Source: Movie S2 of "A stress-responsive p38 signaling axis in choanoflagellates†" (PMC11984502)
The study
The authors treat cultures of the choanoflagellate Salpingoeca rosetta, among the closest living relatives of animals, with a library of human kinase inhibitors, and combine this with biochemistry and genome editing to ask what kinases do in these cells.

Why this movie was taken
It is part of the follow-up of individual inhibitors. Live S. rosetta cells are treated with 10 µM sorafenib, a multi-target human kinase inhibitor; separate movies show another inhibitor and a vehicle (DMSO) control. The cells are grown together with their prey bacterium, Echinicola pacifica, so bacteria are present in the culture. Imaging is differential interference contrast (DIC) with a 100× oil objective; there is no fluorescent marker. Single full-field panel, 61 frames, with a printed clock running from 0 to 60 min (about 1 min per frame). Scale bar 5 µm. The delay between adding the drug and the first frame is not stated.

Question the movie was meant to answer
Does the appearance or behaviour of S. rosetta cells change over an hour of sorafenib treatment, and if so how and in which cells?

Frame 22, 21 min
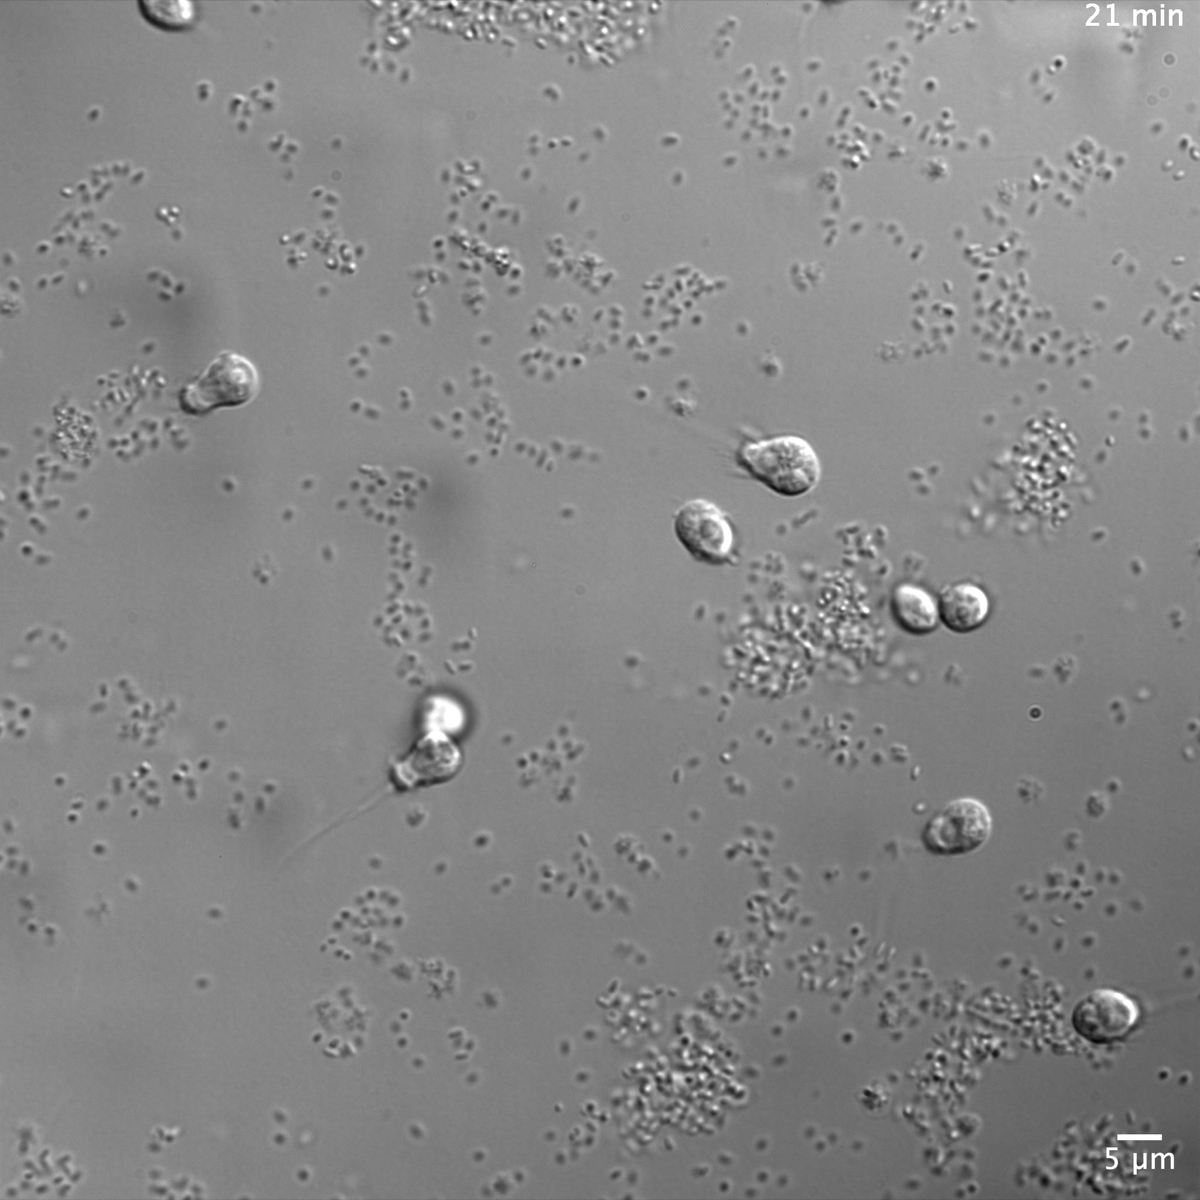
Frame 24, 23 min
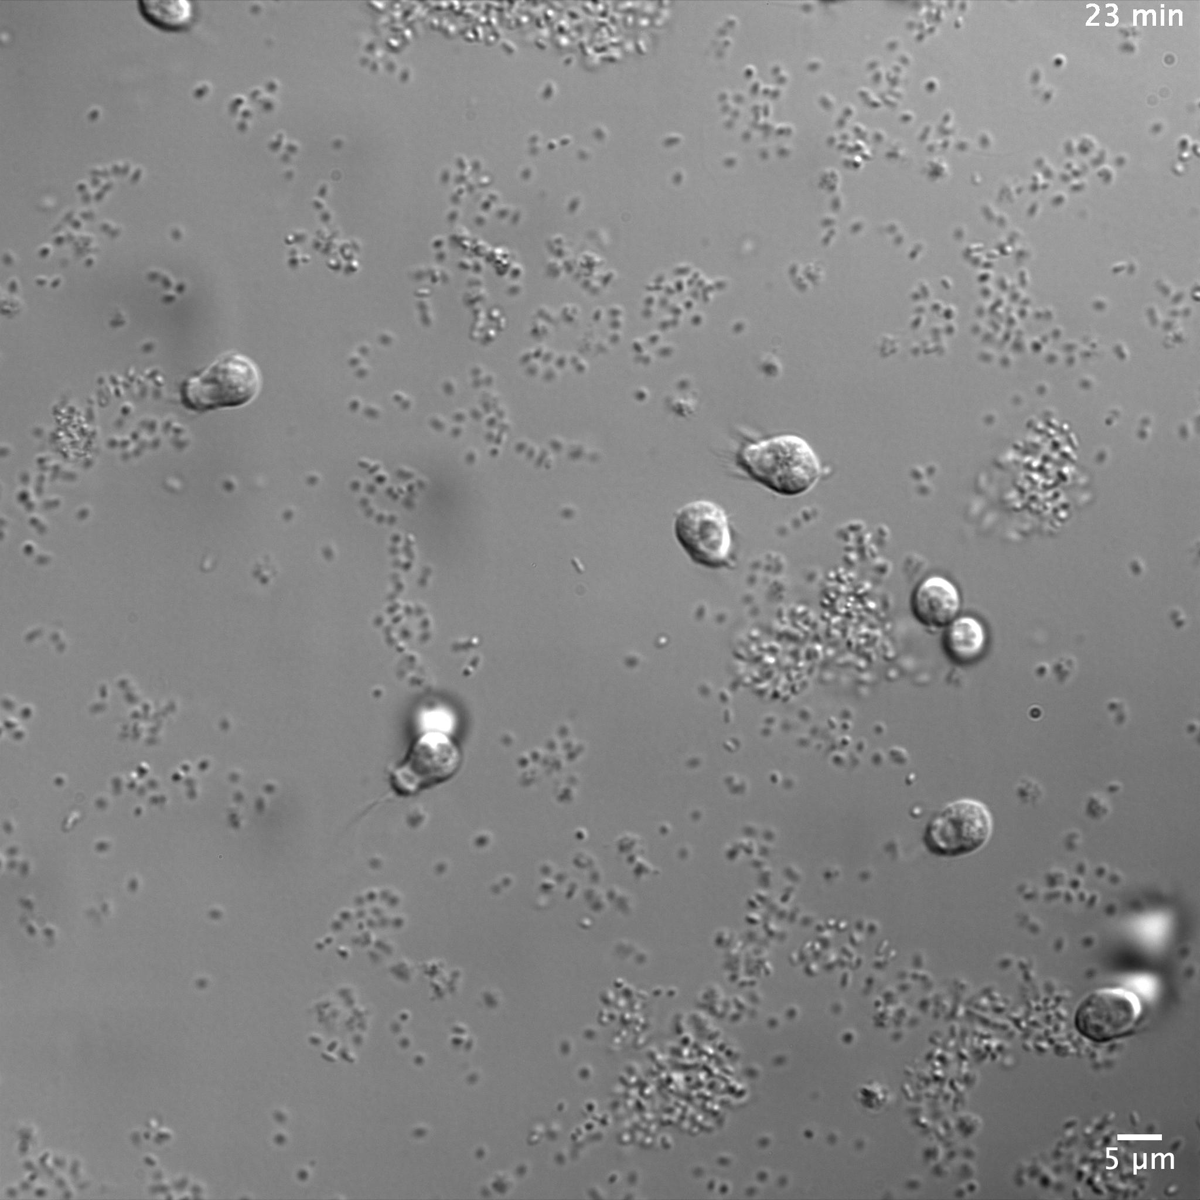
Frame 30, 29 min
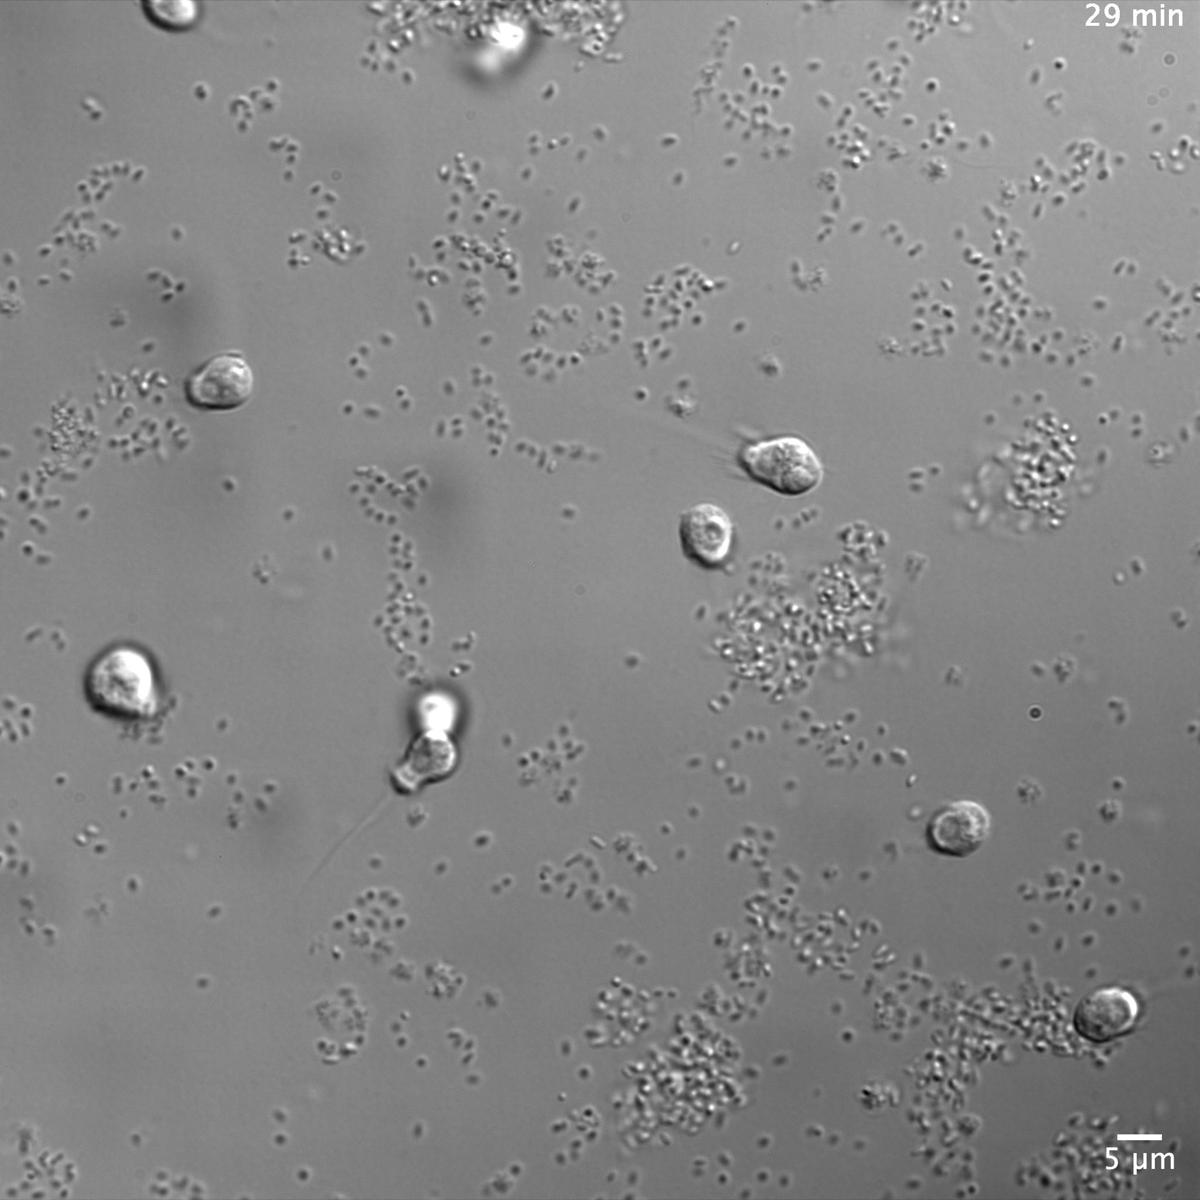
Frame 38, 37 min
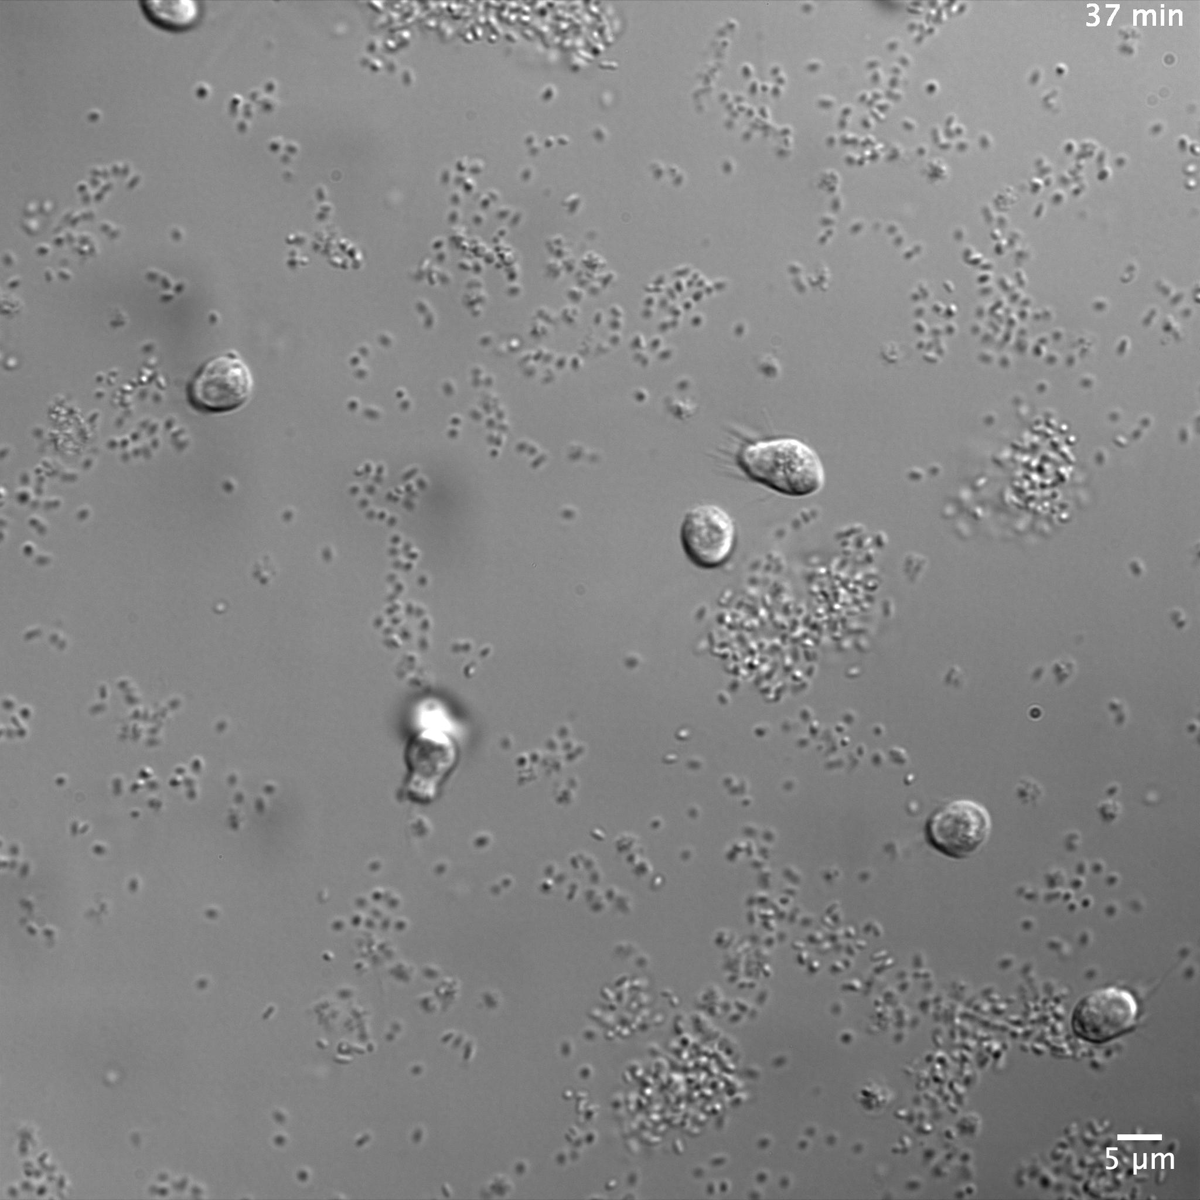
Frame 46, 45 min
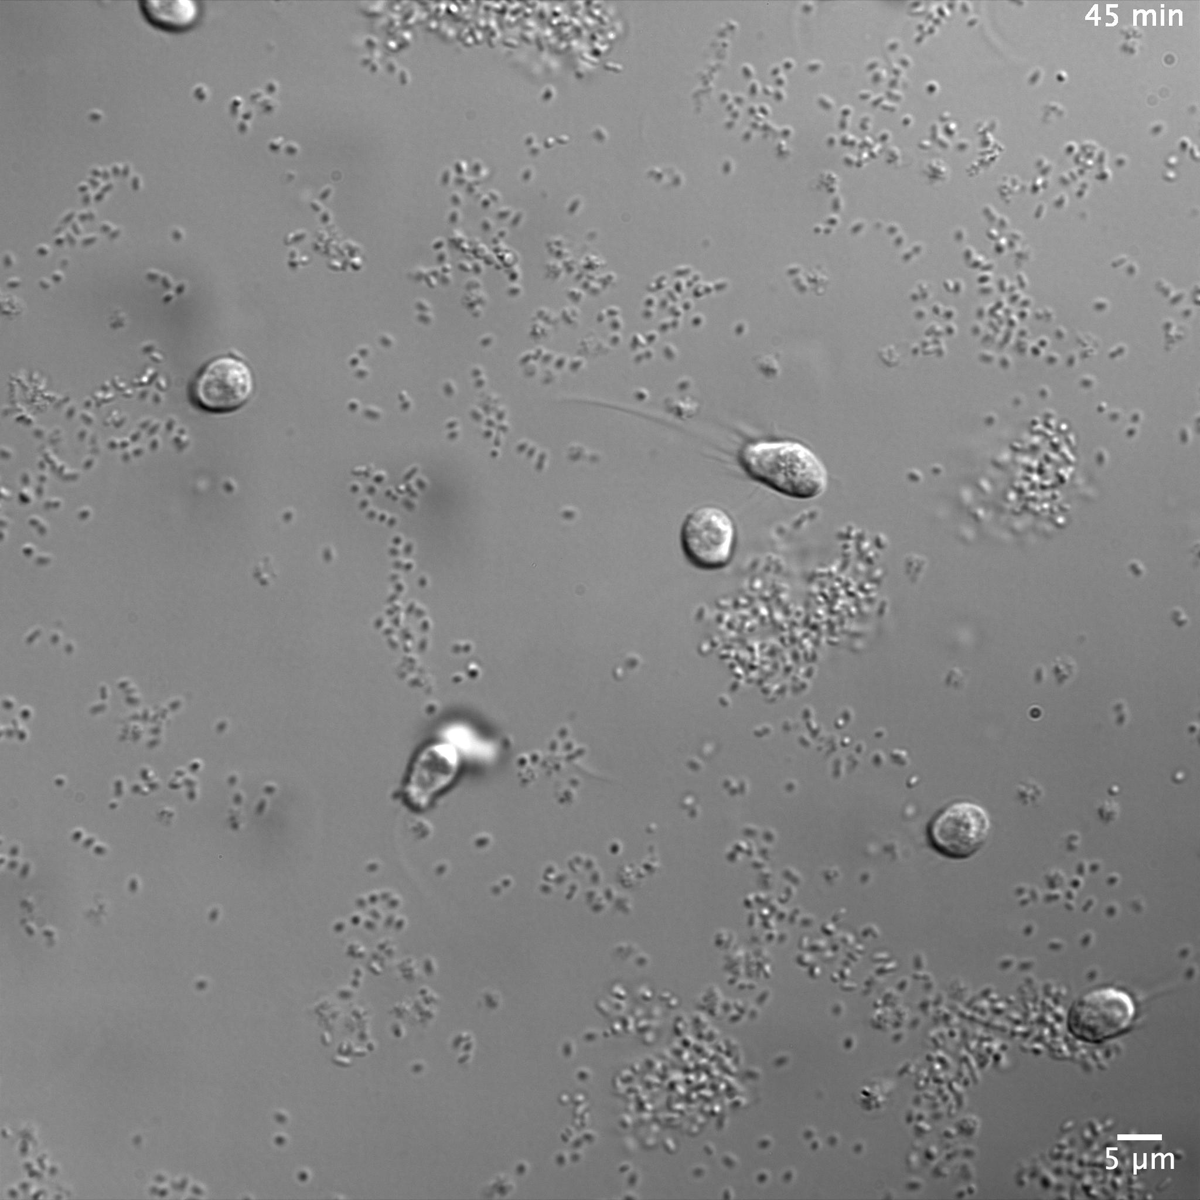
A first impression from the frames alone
Flexible hair-thin processes outside the collar, lengthening, bending and ending as a hook. Seen: short hairs stand on two neighbouring cell bodies from about 20 min. From 31 min longer lines leave the flask's flanks, change angle from minute to minute, become wavy at 52-53 min and end as a stubby hook. They are multiple and off the apical pole, so they are not the flagellum or collar. Established: S. rosetta can carry posterior filopodia. Inference: the drug may increase their number or make them dynamic, and some could touch the neighbour or the glass. Retraction fibres and hairs coming into focus remain possible.

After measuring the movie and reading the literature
Side threads on one cell sweep and curl
In one of five settled drug-treated choanoflagellates, hair-thin threads on the cell's sides appear at about 30 minutes, swing from minute to minute, and one ends as a small curl; the paper's own legend already says treated cells extend filopodia, and such motion is known for animal-cell filopodia.

The drug link cannot be tested here: the vehicle movie has five-minute steps, mid-cell focus and visible compression, and nothing is labelled. What follows concerns one cell among five settled cells in one movie.

The first reader saw something real. The cell that turns into a flask carries very thin threads on both sides, behind the crown of microvilli. Along the upper side none is seen in frames 6-30. From frame 31 one stands up, reaches about 2-2.5 µm, points left at 36-41, lies low, stands upright at 47-50, leans right at 51-52, lies flat at 53 and fades after 56, while its base stays in nearly the same place. On the lower side, faint straight lines appear from frame 30-32 and at least two are present at 40-44. A thread there is bent at 52-53, folded at 54, a long bent line at 55 and a small curl at 58-61. Ridge length in that gap is 0-20 px in frames 7-29, 158 px at frame 54 and 15 px at frame 61, with an empty corridor at zero. Movie S3 shows the same cell, so it is no repeat.

Among the other four cells, the neighbour has short transient stubs and the bottom-right cell has short hairs; two show no clear threads, and none shows a curl.

Against my reading, the threads appear on both sides at the same minute, when the field moves by about one pixel, and bacteria gain contrast through the hour. Focus may therefore set the apparent onset. It cannot explain the swings and the curl. The flagellum is visible separately.

My explanation is filopodia, or similar cell-borne membrane threads, at about 85%. That a single filopodium lost tension and retracted by buckling is inferred (45%): its root is hidden in the halo and its identity across one-minute gaps is not proven. Passive bending, retraction tethers and ordinary settlement remain possible.

The authors' legend to this movie already says most cells elongate and extend filopodia. The main text mentions only body elongation, and Figs 1-3 contain no cell images. Filopodia of S. rosetta are known from electron microscopy, and sweeping, coiling and shortening are known in animal-cell filopodia. What remains is a modest live example, in one choanoflagellate cell, of a known kind of motion. Vehicle cells imaged at the glass, at one-second steps with an actin or membrane marker, would settle identity and cause.

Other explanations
1. Retraction fibres or membrane tethers left as the flask becomes oval (20%, overlaps the main reading). For: the body shortens over the same period. Against: a free tip on the upper flank swings both ways, unlike a taut fibre. Membrane marker test not possible.
2. Pre-existing hairs coming into focus (about 35% for the onset at 30-31; under 5% for the later motion). For: simultaneous onset on both flanks, 1 px field shift, rising bacterial contrast. Against: sweeps and curl.
3. Displaced collar microvilli (10%). Against: the apical fan stays in place and threads arise well behind it.
4. Extracellular strand, adhering bacterium or shed flagellum (10% for the lower thread, 5% for the upper). For: lower root unseen at 54-55. Against: a similar thread on the upper flank keeps its base on the cell for about 20 min; flagellum still present.
5. Passive bending by flow or thermal motion rather than active dynamics (40% for the sweeps). One-minute frames cannot separate these.
6. Ordinary settlement behaviour independent of drug (45% as cause). For: filopodia are described in choanoflagellate settlement. No usable control.

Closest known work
Nearest: PMC11984502 (source, opened by passages): same movie, filopodia named in the legend; no motion described in the passages read.
PMC8960877 (opened by passages): animal-cell filopodia rotate, sweep, buckle, coil and shorten within minutes; same motion, labelled actin, different organisms.
PMC6481868 (opened by passages): posterior filopodia of S. rosetta in electron microscopy; fixed, untreated.
PMC6803389 (opened by passages): filopodia and filopodial contacts in rosettes, called variable and perhaps transient; fixed.
PMC7895527 (opened by passages): notes filopodia in choanoflagellate settlement (citing Dayel 2011, unopened); studies blebs under confinement.
PMC4012994 and PMC4054682: no match for filopodi.
Left as new: a live, unlabelled view of side threads sweeping and one curling in a single S. rosetta cell.

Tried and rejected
Ridge strength in a box was a weak measure: one control box lay on the flask and another drifted upward; replaced by skeleton length in a corridor, where two of four control corridors were unusable and one is contaminated early. A first crop of other cells was misplaced, redone. DMSO-sorafenib hair counting was rejected: focus, sampling and compression differ. The search for sorafenib and filopodia gave no relevant hit; the search for kinase inhibitors in choanoflagellates returned the source paper and no other relevant drug study.

